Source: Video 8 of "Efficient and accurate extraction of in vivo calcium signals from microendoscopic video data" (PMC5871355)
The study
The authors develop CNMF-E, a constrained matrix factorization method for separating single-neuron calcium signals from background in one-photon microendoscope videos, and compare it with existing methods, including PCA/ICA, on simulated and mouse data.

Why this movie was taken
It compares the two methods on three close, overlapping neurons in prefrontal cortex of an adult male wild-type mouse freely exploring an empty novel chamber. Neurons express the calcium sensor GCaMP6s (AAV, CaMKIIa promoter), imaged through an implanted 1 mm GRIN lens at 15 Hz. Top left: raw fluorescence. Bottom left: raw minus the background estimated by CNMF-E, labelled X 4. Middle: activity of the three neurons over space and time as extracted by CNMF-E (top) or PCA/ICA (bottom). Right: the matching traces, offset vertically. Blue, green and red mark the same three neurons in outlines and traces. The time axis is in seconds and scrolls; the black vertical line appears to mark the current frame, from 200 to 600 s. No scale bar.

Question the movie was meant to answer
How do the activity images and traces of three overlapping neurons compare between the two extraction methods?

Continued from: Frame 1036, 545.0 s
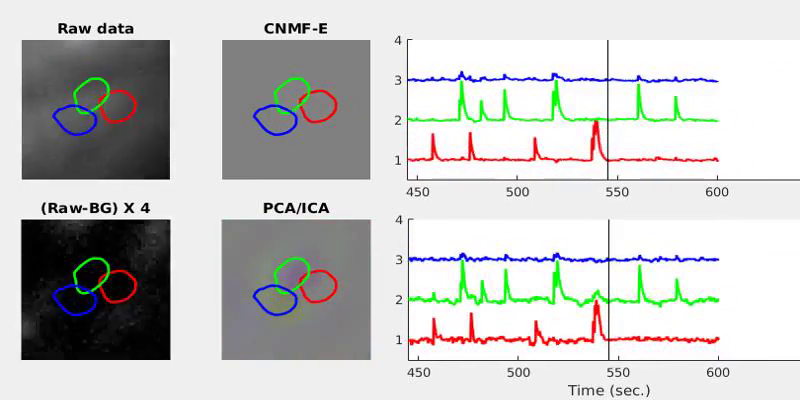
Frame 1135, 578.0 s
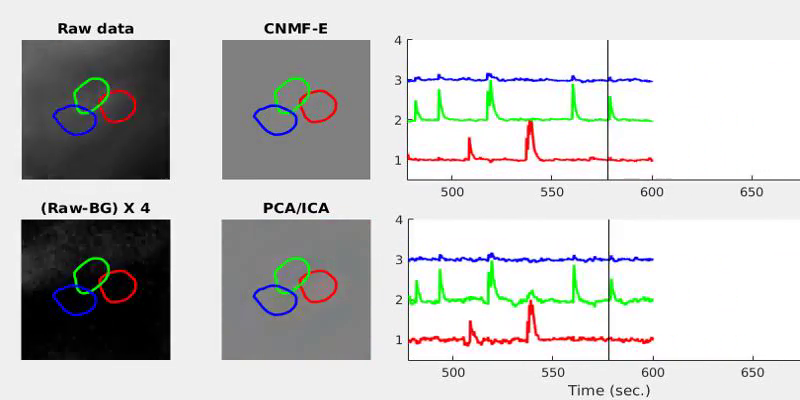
The middle-trace neuron ends a silence of nearly 40 s with one sharp burst near 560-561 s, then clears its calcium. Its soma is bright at 561.3 s, even in the raw image, and dark by 567 s. The single-peaked transient suggests one compact group of spikes, unlike the stepwise loading at 519 s. At 578 s all three cells are dark, but the traces place another middle-trace transient about a second later.

The raw glow is brighter at 567 s, after the soma has cleared, and dims by 572.7 s. Tissue-wide signal and this cell's firing can therefore separate, which weakens the idea that its bursts simply join wider network events.

CNMF-E assigns the light reaching both neighbours to the middle-trace neuron; PCA/ICA rings it with opposite-sign signal, including over part of the top-trace neuron. CNMF-E's small top-trace bump near 560 s again fits spillover, though weak co-firing remains possible. At 572.7 s an edge source beyond the top-trace neuron brightens without appearing in CNMF-E's image.

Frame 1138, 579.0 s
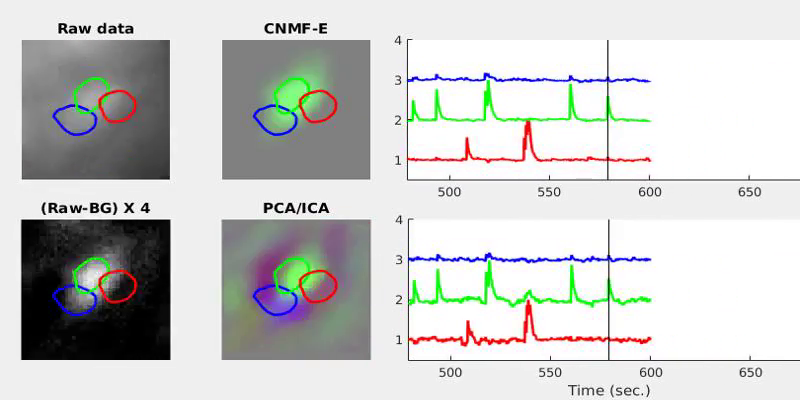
The middle-trace neuron fires the burst its trace predicted, about 18 s after its last, while its two neighbours produce no large transient. Its soma goes from dark at 578 s to bright by 578.7 s, the fast rise expected when a compact group of spikes admits calcium faster than it can be cleared. The trace peak is smaller than at 560 s, so this burst probably contains fewer spikes.

The raw glow rises across the whole field within the same 0.7 s, as around the 471 s burst. Because it reaches far beyond the soma, it is probably summed out-of-focus and neuropil activity, though movement or blood flow could contribute. My 578 s doubt therefore softens: this cell sometimes fires with the wider tissue, but the two need not coincide.

CNMF-E assigns the light spreading into both neighbours to the middle-trace neuron. PCA/ICA again adds opposite-sign patches, including over part of the top-trace cell, consistent with negative weights rather than inhibition.

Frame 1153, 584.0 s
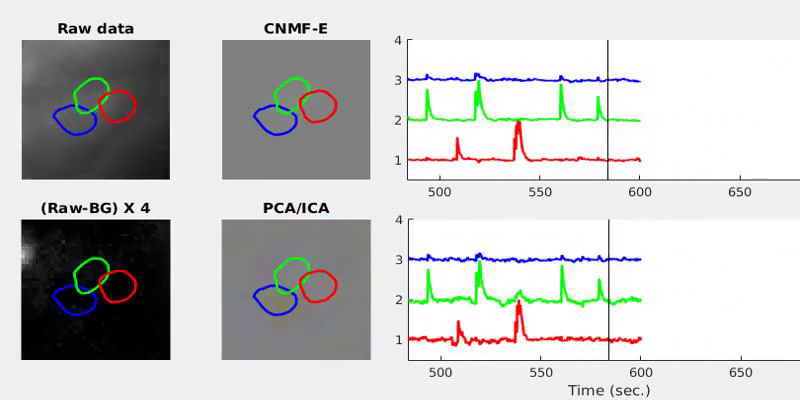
The middle-trace neuron stops firing and clears its calcium, so all three cells are silent again. Its soma is strongly bright at 579 s, about half as bright by 580 s, faint at 581 s and dark by 583 s, with no new rise interrupting the fall. From that half-bright level it fades faster than after the larger, stepwise load at 519 s, probably because a compact burst leaves less calcium to remove before GCaMP6s light sinks below detection.

The raw glow barely changes while the soma loses its first half, then dims across the field and keeps falling after the soma is nearly dark. The field-wide rise was therefore transient, and its slower decline fits many sources ending at different times, though movement or blood flow remains possible.

PCA/ICA's opposite-sign patches fade with the middle-trace signal, again as expected from negative weights rather than inhibition. By 584 s another source, probably a neuron, has brightened at the field edge on the top-trace neuron's side. CNMF-E stays flat, and PCA/ICA shows only faint mottling.

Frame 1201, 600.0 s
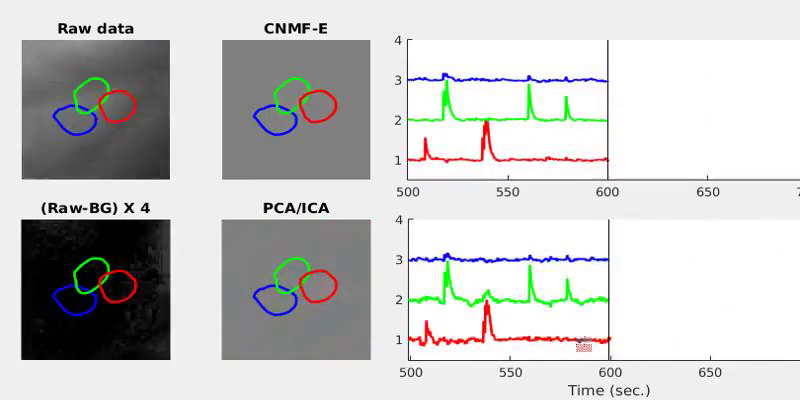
All three neurons stay silent to the end of the movie while the tissue around them remains active. A source at the field edge beyond the middle-trace neuron flashes at 585-586 s. The diffuse source beside the middle- and top-trace neurons, probably an out-of-focus cell, brightens by 586.7 s, strengthens at 589.3 s and is almost gone by 592 s. The edge source seen at 584 s also fades by then. Another on the bottom-trace neuron's side is brightest near 598 s and faint by 600 s. The raw glow jumps across the field by 585 s, fluctuates, then stays raised and is highest near 599 s. It outlasts the diffuse source, so it probably sums many cells and neuropil, though blood flow or movement could contribute.

CNMF-E stays flat throughout. PCA/ICA makes the middle-trace cell weakly negative at 586.7 s and the dark top-trace cell weakly positive at 592 s, probably residual mixing of surrounding light. CNMF-E therefore matches the visible silence better, but silence here means no detectable burst: in mouse visual cortex under population-imaging conditions, fewer than 10% of isolated single spikes were detectable with GCaMP6 [PMC8060029].

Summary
Spiking admits calcium into these prefrontal neurons and GCaMP6s brightens; clearance then dims it over seconds. Their somata overlap in projection, and one-photon light adds glow from out-of-focus cells and neuropil, so pixels mix sources.

All three cells are quiet at 200 s. They then fire mostly separate, sparse bursts, with a joint cluster near 271-274 s followed by about 30 s of silence. The top-trace neuron fires from 233 to 437 s, including its strong burst near 331-332 s, which passes to the bottom-trace neuron within about a second. Those two fire nearly together again near 436-437 s while the middle-trace neuron stays silent. The middle-trace neuron then dominates, with bursts near 472, 482, 494, 518-519, 560 and 579 s, interrupted by the bottom-trace neuron's transients near 476 and 509 s and its large burst near 540 s. From about 584 s all three are silent to the end, although surrounding sources, including a fourth neuron and a diffuse out-of-focus one beside the trio, come and go through the movie.

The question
The movie shows the difference between methods clearly, but settles their accuracy only partly. Both recover nearly all large transients at similar times. At 332 and 540 s, CNMF-E assigns the light to the one visibly bright neuron, whereas PCA/ICA adds opposite-sign patches over or beside it. PCA/ICA's middle trace dips at 332 s and bumps at 540 s, without CNMF-E counterparts, consistent with neighbour leakage. During silence (200, 470, 600 s), CNMF-E's image is flat; PCA/ICA's is faintly mottled, least at 600 s, and its traces are noisier. Three cautions apply. CNMF-E's model requires non-negative footprints and activity [PMC7842953], so its lack of opposite-sign patches is partly built in. It also leaks a little: its top trace bumps with the largest middle-trace bursts (472, 519 s) and near 240-260 s, and its bottom trace rises slightly with the fourth neuron (267 s), though about half as much as PCA/ICA's. The raw image supports the major assignments, but the subtracted image uses CNMF-E's own background, and spikes were not recorded independently.

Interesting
1. The top-trace neuron produces large transients only from about 233 to 437 s in the 100-600 s of trace shown. It might follow a behavioural state or habituation to the chamber. The timing is fairly certain, the cause unknown. Aligning activity with tracked behaviour over repeated sessions would test this.

2. Five of the nine large top-trace transients have a bottom-trace transient within about 2 s (near 273, 278, 332, 362 and 437 s), against fewer than two expected if one trace is shifted at random. Only one has a middle-trace transient that close, about the chance level, although the middle-trace neuron overlaps both. Shared input may matter more than proximity, but with a 1.5 s window the count falls to three, no longer clearly above chance. Longer recordings could test the coincidence; paired recordings could test connection.

3. Field-wide glow jumps with the middle-trace bursts at 471 and 579 s, but also without large transients in these cells near 401, 565 and 585 s, and at 519 s only after the soma is already bright. The jumps are nearly uniform and the field does not visibly shift, so sideways movement is unlikely. Population or neuropil activity, blood flow or a change in illumination remain; I am moderately confident that the glow is separable from these cells, less so that it is neural. Calcium-independent fluorescence and two-photon imaging could help separate the causes.

